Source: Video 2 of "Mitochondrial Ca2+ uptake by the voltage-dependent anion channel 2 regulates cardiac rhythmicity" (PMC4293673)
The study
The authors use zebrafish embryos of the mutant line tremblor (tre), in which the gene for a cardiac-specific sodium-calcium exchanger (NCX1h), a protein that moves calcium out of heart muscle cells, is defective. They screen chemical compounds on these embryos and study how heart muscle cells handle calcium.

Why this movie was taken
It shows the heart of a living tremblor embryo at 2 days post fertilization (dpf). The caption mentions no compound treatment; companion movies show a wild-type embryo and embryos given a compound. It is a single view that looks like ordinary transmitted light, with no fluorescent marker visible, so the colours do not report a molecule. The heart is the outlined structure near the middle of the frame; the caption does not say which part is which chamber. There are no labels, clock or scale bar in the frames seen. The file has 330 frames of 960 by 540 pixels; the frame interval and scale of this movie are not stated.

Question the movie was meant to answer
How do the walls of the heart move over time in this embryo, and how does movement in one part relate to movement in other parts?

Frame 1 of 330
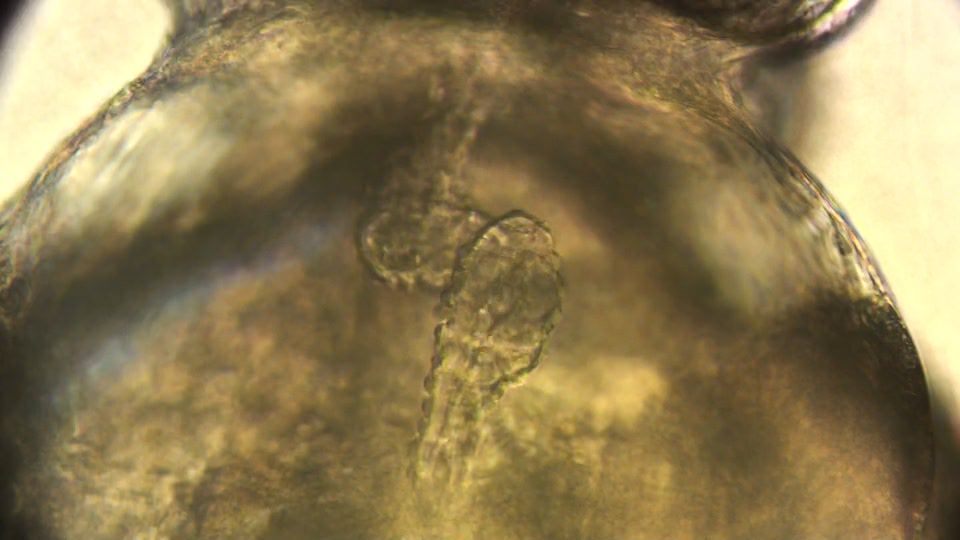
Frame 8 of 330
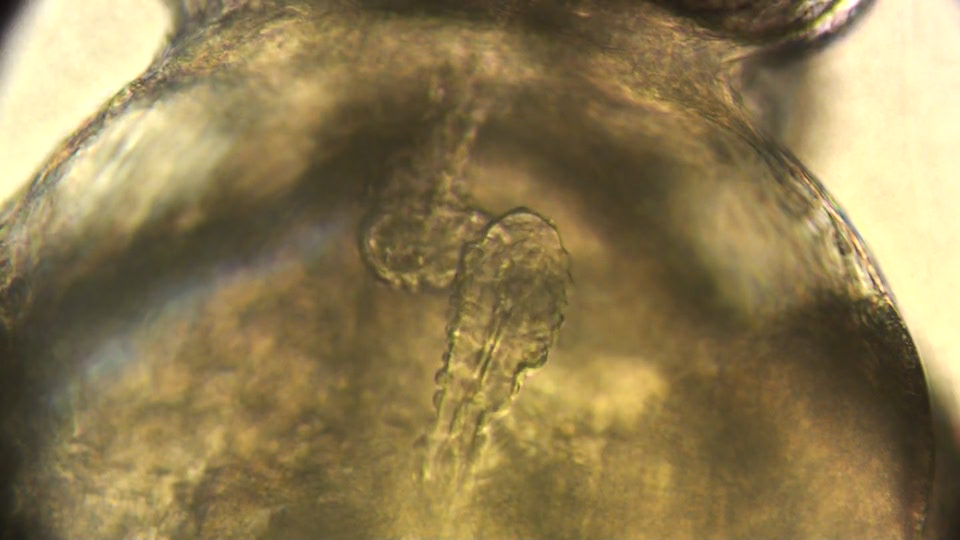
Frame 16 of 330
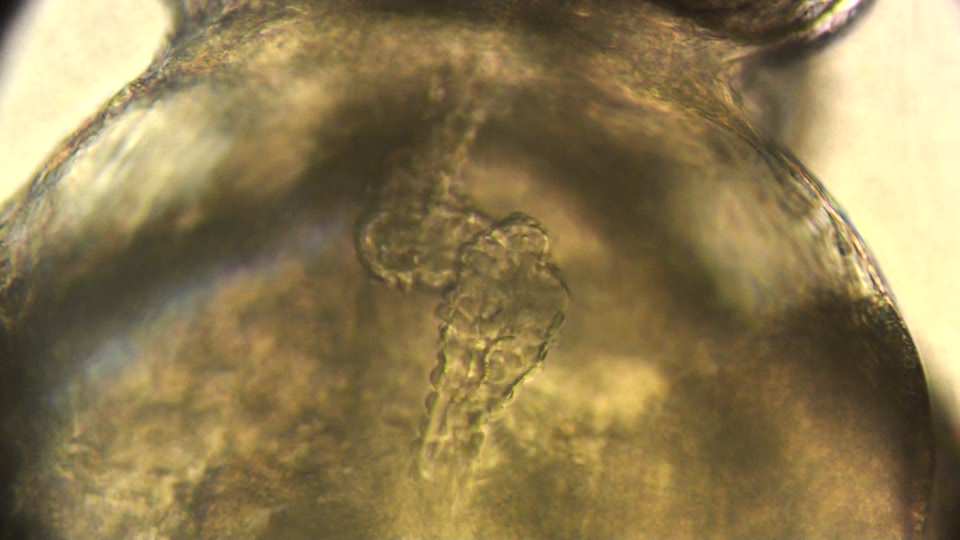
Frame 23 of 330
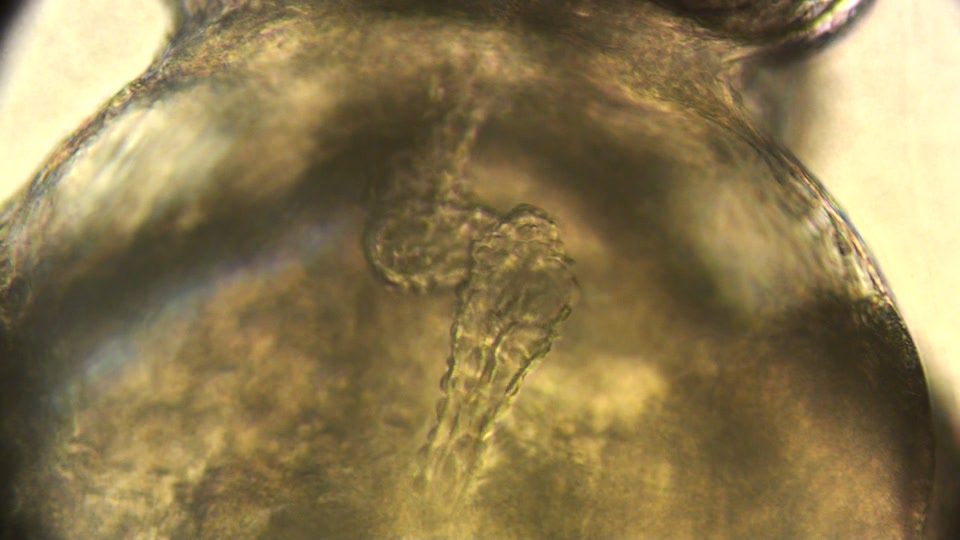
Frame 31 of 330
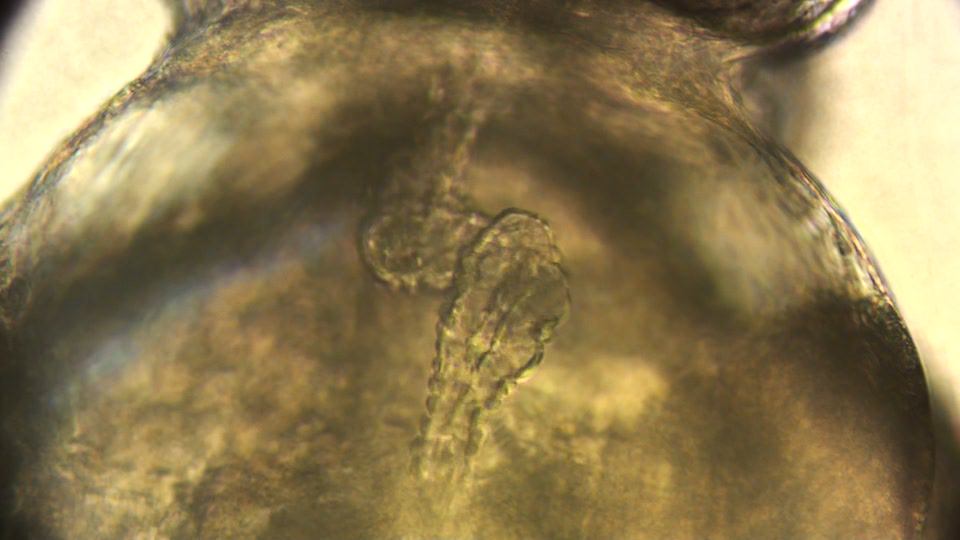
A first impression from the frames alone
Local contractions run round the atrial outline in one fixed direction and fill the whole cycle, with no shared rest. The atrium steps in at the outer wall under a broad dome (frames 97, 189, 217, 283), then tightens the dome (16, 48, 198, 292), then pulls in the ventricle-facing wall (23, 85, 207, 264, 330), and then starts again at the outer wall. This order goes one way round the outline. The lags in the notes (about 10 frames, then about 8, then the remainder of about 30) leave no sampled moment when every region looks relaxed. A pacemaker beat normally ends in a whole-chamber diastole. A single re-entrant wave would keep part of the ring active at all times and keep a stable direction and period. The notes list a circulating wave as an option but do not use the fixed direction or the missing rest as evidence. That this is re-entry is inference: slow conduction from the inflow, or fluid shifting between regions, could give a similar order.

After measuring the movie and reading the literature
Mutant "fibrillating" atrium moves in repeating order
In one mutant fish heart described as fluttering without coordination, the atrial walls move inward in a steady repeating order, but the order of movement differs from the order of local shortening, and there is no good evidence that a contraction wave circles the chamber.

Three tests the re-entry idea needs could not be run: no voltage or calcium signal, no ablation, and no check of my direction measure on synthetic waves. The direction test that could be run came out against it, though not cleanly.

The paper calls this tremblor heart fibrillating with local, unsynchronised contractions and plots zero mutant rate and shortening. In this one embryo the wall movement is more orderly than that. Tracking all 330 frames, checked against separately traced edges, shows the outer wall moving in, then the dome (7-16 frames later in 9 of 10 events), then the left wall (5-10 frames, 10 of 10), then the outer wall again (7-15 frames, 11 of 11). One cycle is about 30.5 frames. The first reader's last lag of about 30 frames was a result of sparse frames.

The dome also moves in about every 15 frames, 20 times against 11 for the outer wall. Local shortening does not show this ratio (13 against 10), so some dome movement may be passive. Movement and shortening also disagree about order, so the visible march is not simply the order of contraction.

Shortening comes later towards the dome on both upper walls, in 9 of 9 thirty-frame blocks each. Round the outline these are opposite directions, which the first reader named as refuting. The lower walls agree less well (7 of 9 left, 6 of 9 right), and right-wall displacement runs the other way. Limb narrowing ascends in only 60% of frames and, in the slower band, the dome narrows before the limb. The winding count leans towards rotation (201 of 289 frames), but half-cycle phase jumps make it unreliable.

The missing rest shows that regions are out of step, no more: random shifts do equally well, and an absolute threshold finds nearly relaxed intervals. Wild type shows no motionless frame either.

The ordered pattern was absent in the two other deficient hearts I could measure. Another paper on this mutant reports coordinated contractions in about 14% of control embryos, so this may be a partly coordinated individual.

I favour slow waves from the inflow with a swaying limb, about 45%; coupled local oscillators, about 30%; re-entry, about 12%. All three are inference. What is seen is a repeating order of wall movement in one embryo; its cause is untested.

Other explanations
(1) Two or more local oscillators, coupled mechanically or weakly electrically: about 30% (inference). For: period map patchy, nodes, different dominant periods in neighbouring regions. Against: repeated lags and same-sign gradients, though coupling could produce both.
(2) Single re-entrant wave: about 12%. For: fixed movement order and winding mostly +1. Against: shortening goes opposite ring ways on the two upper walls (9 of 9 blocks each); displacement gradients also change sign round the outline; half-cycle jumps. The extra dome inward movement also fits a loop poorly, but may be passive. Not excluded: a circuit in the unseen depth of the chamber.
(3) Largely uncoordinated fibrillation as captioned: about 8%. For: ring-mean shortening sd 1.5% against 5.3% locally; projected area swing 4.9%; rest no different from random shifts. Against: a 30-frame cycle average accounts for 71% of displacement and 67% of shortening variance (fitted and tested on the same data, so optimistic).
(4) Codec or sampling artefact: under 5% for the motion; sparse sampling does explain the wrong 48-frame cycle. The closeness of 15.2 to the 15-frame refresh is noted.

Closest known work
Nearest: PMC4293673 (source, opened). Same movie and mutant; local contractions known. Left as new: only the repeating movement order and about 30.5-frame cycle in this one embryo.
PMC8416314 (opened): same mutant; most uninjected hearts fibrillate with cells uncoordinated, but about 14% of control transgenic ncx1-deficient embryos show coordinated persistent contractions. Partial order therefore has a precedent; no direction or phase in passages read.
PMC5576919 (opened): same mutant, chaotic contractions, cyclic calcium transients abolished; no spatial order in passages read.
PMC3836769 (opened): atrial NCX1 knockout mouse, atria silent but conduct when paced; differs in lacking spontaneous activity.
PMC3751826 (opening only): peristaltic contraction of embryonic heart tube, background.
Langenbacher 2005 and Ebert 2005, the original descriptions, were not found by search and not read; they could already show such waves.

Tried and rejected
Two-to-one dome-to-limb contraction: kept only as a movement rhythm, because shortening counts do not match (13 dome, 10 outer, 16-17 limb). Movement order as contraction order: rejected; shortening cross-correlation gives different lags (outer to dome -13, dome to ventricle-facing wall -9 frames, against +8 in movement). Edge tracing failed or saturated on some lines (R450, R300). Divergence maps patchy. Winding number ambiguous at nodes. Shared rest depends on threshold and is no different from the shift null. Wild-type stillness not discriminating.

